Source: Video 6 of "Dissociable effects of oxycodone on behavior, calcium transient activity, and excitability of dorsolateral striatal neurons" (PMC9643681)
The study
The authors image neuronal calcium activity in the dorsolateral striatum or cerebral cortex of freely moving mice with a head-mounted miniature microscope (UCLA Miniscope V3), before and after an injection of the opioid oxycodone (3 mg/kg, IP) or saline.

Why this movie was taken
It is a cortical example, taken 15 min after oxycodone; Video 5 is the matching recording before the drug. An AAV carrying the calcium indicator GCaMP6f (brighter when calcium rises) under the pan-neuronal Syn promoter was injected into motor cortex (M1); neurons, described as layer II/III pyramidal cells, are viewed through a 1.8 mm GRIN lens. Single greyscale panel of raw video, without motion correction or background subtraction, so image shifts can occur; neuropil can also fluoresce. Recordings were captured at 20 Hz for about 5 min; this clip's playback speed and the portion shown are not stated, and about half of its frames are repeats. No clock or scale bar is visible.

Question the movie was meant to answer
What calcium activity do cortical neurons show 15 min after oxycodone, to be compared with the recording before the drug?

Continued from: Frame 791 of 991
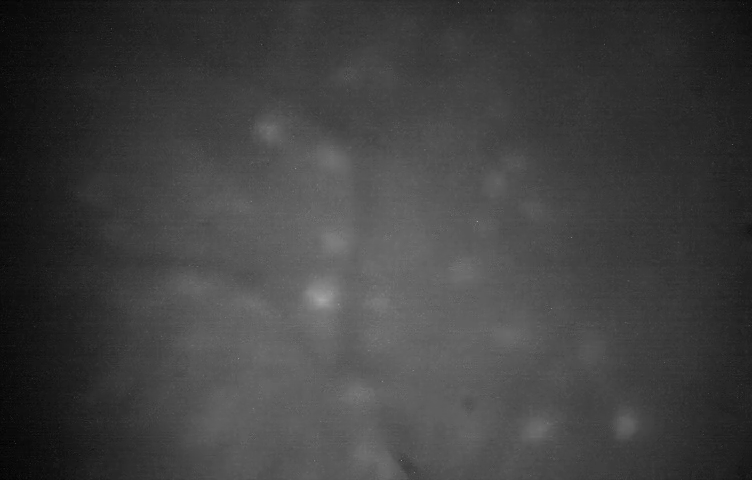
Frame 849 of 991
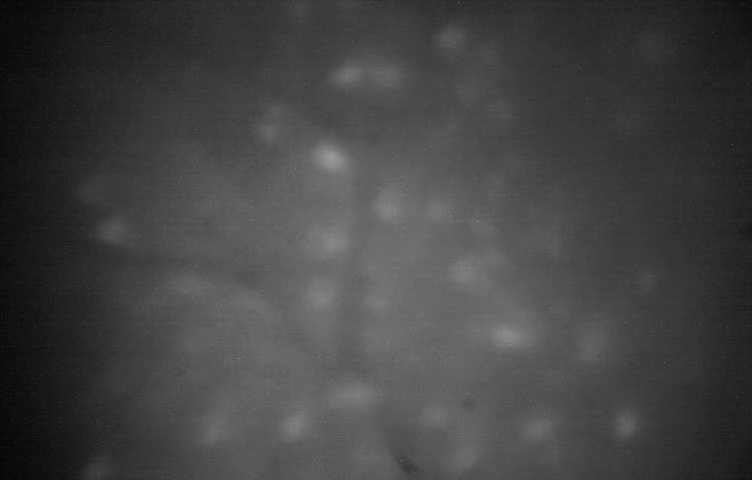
Drive now sweeps through most of the imaged population, and the bout resembles the previous one in part. The neuron at the central vessel's upper end and both lower-left neurons start loading within the first few frames. The vessel neuron then stays bright, suggesting sustained firing. The outer lower-left cell climbs without a break, while its inner neighbour stalls and then climbs again, so it fills later; both start to ease afterwards. The source below and to the right of the central pair fires, then others farther right. The uppermost pair strengthens gradually, and the far-left cell rises in two steps. The central pair comes last, left member first. Meanwhile the lower-vessel cell clears its calcium throughout, as expected if its firing has slowed.

In the previous bout, too, the lower-left cells started together, and the central pair and far-left cell followed while the lower-vessel cell declined. That resemblance hints at recurring input patterns, perhaps tied to a repeated movement. But the central pair's order is reversed, and the far-left cell now precedes that pair, so the sequence is not rigid. Fifteen minutes after oxycodone, broad recruitment clearly remains possible.

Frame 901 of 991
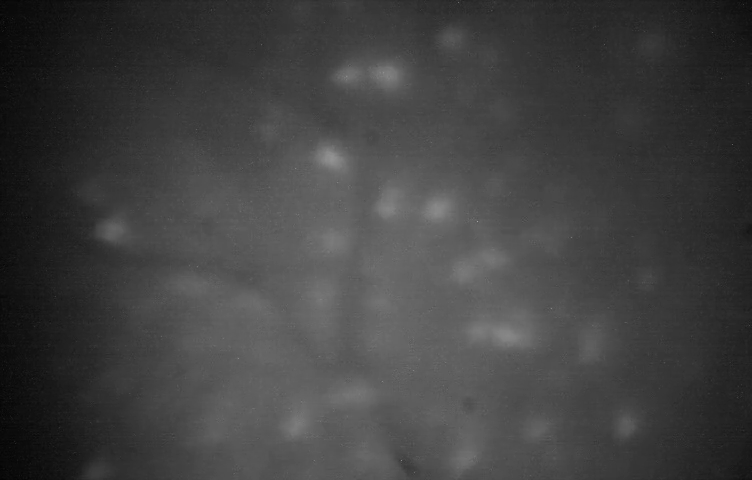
The bout persists by turnover: some neurons fire again or keep loading while others clear calcium. The central pair's right member loads strongly over about the first third of the interval and stays bright, while its left partner strengthens around two-thirds through and then eases. The inner lower-left neuron brightens at about that time and also declines, as after a short burst, while its outer neighbour keeps fading. The inner cell likewise fired alone late in the previous bout, supporting only partial shared input and extending the resemblance between bouts. The uppermost pair's right member climbs through most of the interval.

Just before the end, several cells change in a single step. The uppermost pair's right member, the far-left cell, the soma above the lower-vessel cell and a source to the right of the central pair gain signal, while the pair's left member and the inner lower-left neuron lose several times more than they had been losing per image. Calcium is not cleared so fast within one camera frame, so a few images are probably missing here. The apparent synchrony of these late onsets is therefore not evidence of a common input. The lower-vessel cell dims, and the surrounding glow does not rise to match, so brighter illumination cannot explain the gains.

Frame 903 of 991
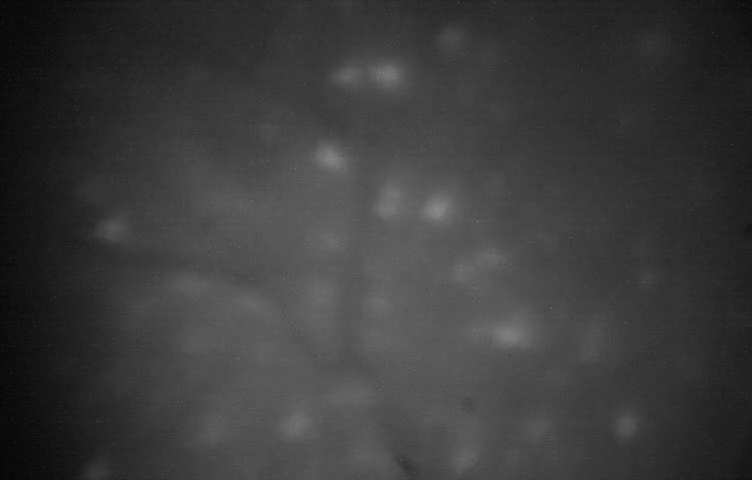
The population looks different across this short step because the recording almost certainly skips time, not because the neurons all change at once. Most active cells, including those that had just brightened, lose between a tenth and half of their signal: the far-left cell drops by a third, the source touching the bright lower-right neuron by about half, and the two blurred sources to the right of the lower central vessel dim together. The neuron at the vessel's upper end, the left members of the central and uppermost pairs and the soma below the lower vessel fall too. The central pair's right member and a patch in the left-hand tissue instead brighten, so they fired during the missing stretch.

GCaMP6f cannot lose this much in one 50 ms camera frame, and on either side of the step the same cells change far more slowly. At the rate some of them usually fade, the gap is worth about 20-35 frames of this clip. The glow falls by about 8% in the same step, unevenly, as expected if neuropil activity also eased, though illumination could contribute. The step therefore shows that the bout weakened over an unseen interval; it cannot show that these cells rose and fell together.

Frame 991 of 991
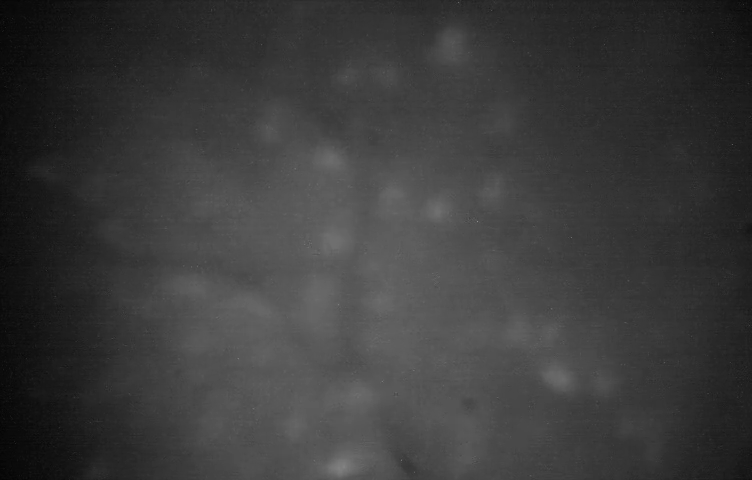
The bout ends this clip in turnover rather than a third silence: neurons that dominated it clear calcium while different ones fire. The far-left cell fades early and the uppermost pair steadily, so that pair's sustained firing has probably slackened. The inner lower-left neuron fades too, with a small rebound late on. The central pair's left soma almost empties, although the source above it still flickers, while the right member and the neuron at the vessel's upper end dim but stay visible.

The cell to the upper right of the central pair loads first, then eases. Just past the midpoint, several scattered cells appear: a neuron at the lower edge of the tissue, two adjacent lower-right somata, a cell at the far-left margin and the upper-left neighbour. Several of these jump in one step while other cells drop abruptly, so a few camera images are probably missing there and their exact order is lost. They then keep their signal or go on brightening, so the recruitment itself is real. The neuron beyond the uppermost pair follows, and a soma left of the central vessel comes last. Vessels stay in place, so changing input to separate subsets is the likelier cause than movement.

Fifteen minutes after oxycodone, cortex thus still alternates broad bouts with reversible lulls; whether their rate, size or coordination has changed requires the pre-drug recording.

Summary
Motor cortical neurons spike when thalamic and cortical excitation outweighs local inhibition. Calcium entry then brightens GCaMP6f, and extrusion lets it fade. Times are frame numbers because the playback rate is unknown. Several somata fire asynchronously at frames 1–81, then quieten together into near-silence (about 145–225), broken only by a weak swell of the glow near 190. Activity restarts with the cell left of the lower central vessel (from about 229) and spreads through most visible neurons (289–407), including many active before the lull. The bout then changes membership (about 420–480) before it wanes into a second near-silence (about 580–715), interrupted by one small event near 600. A second recovery begins with other cells. The lower-vessel cell joins late (757–783), recruitment becomes broad (791–849), and firing then shifts to different cells (849–991). Images are almost certainly missing at 901–903 and probably at 899, 953 and 965, so the sudden joint changes there are not neural events. Vessels hold position and neighbours often change in opposite directions, so motion or illumination cannot explain the main pattern. Fluctuating shared drive, filtered by each cell's inputs and excitability, probably does.

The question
Fifteen minutes after oxycodone, these neurons show spontaneous calcium transients, staggered from cell to cell but grouped into broad bouts separated by reversible lulls. Frames 1, 407 and 849 show many active cells; 179 and 677 show near-silence; 271 and 757 show recovery. The pre-drug clip (Video 5) views the same field and looks different. There, 3 to 16 of 66 measured sites are lit at any time (0 to 26 here), whole-field brightness barely varies (2% against 10%), and cells are on average uncorrelated (mean pairwise correlation 0.00 against 0.19 here). It also has more separate transients (121 against 80), and one of its brightest cells, beside the left-hand vessel, is silent here. The drug has therefore not abolished activity; in this pair of clips activity is more clustered and correlated, with fewer separate events. That is one clip each from what appears to be one field, without saline or behaviour, so the change cannot be assigned to oxycodone rather than time or movement. Event rates per minute are unavailable, because the playback speed is unknown and images are missing. Overall, it answers the question partly.

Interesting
1. The lower-vessel cell is bright when few others are (271, 783) and dim during broad recruitment (407, 849–991); its signal leads the population's by about 60–80 frames. It may belong to an early or differently tuned ensemble. Confidence is low to moderate, with two bouts, and other cells came first in the second. Test cross-correlations against shuffled traces in longer recordings, then use targeted optogenetic stimulation.

2. The two bouts partly replay: the lower-left neurons start loading together, the far-left cell and central pair follow, and the inner lower-left cell later fires alone (289–405, 849–901). This could reflect a recurring movement-related sequence with partly shared inputs. Confidence is low, with only two bouts, the central pair's order reversed and the far-left cell's place changed. Test longer recordings with synchronized behavioural video.

3. Two population-wide lulls (about 145–225 and 580–715) have no counterpart in the pre-drug clip, which suggests fluctuating arousal, immobility or inhibition. In other work, acute morphine combined hyperlocomotion with sleep-like slow cortical activity in awake mice [PMC13622156, preprint], so either route is possible. I am fairly sure of the lulls, unsure of the cause. Test with an accelerometer, EEG and interneuron imaging, comparing baseline, saline, and oxycodone with or without naloxone.

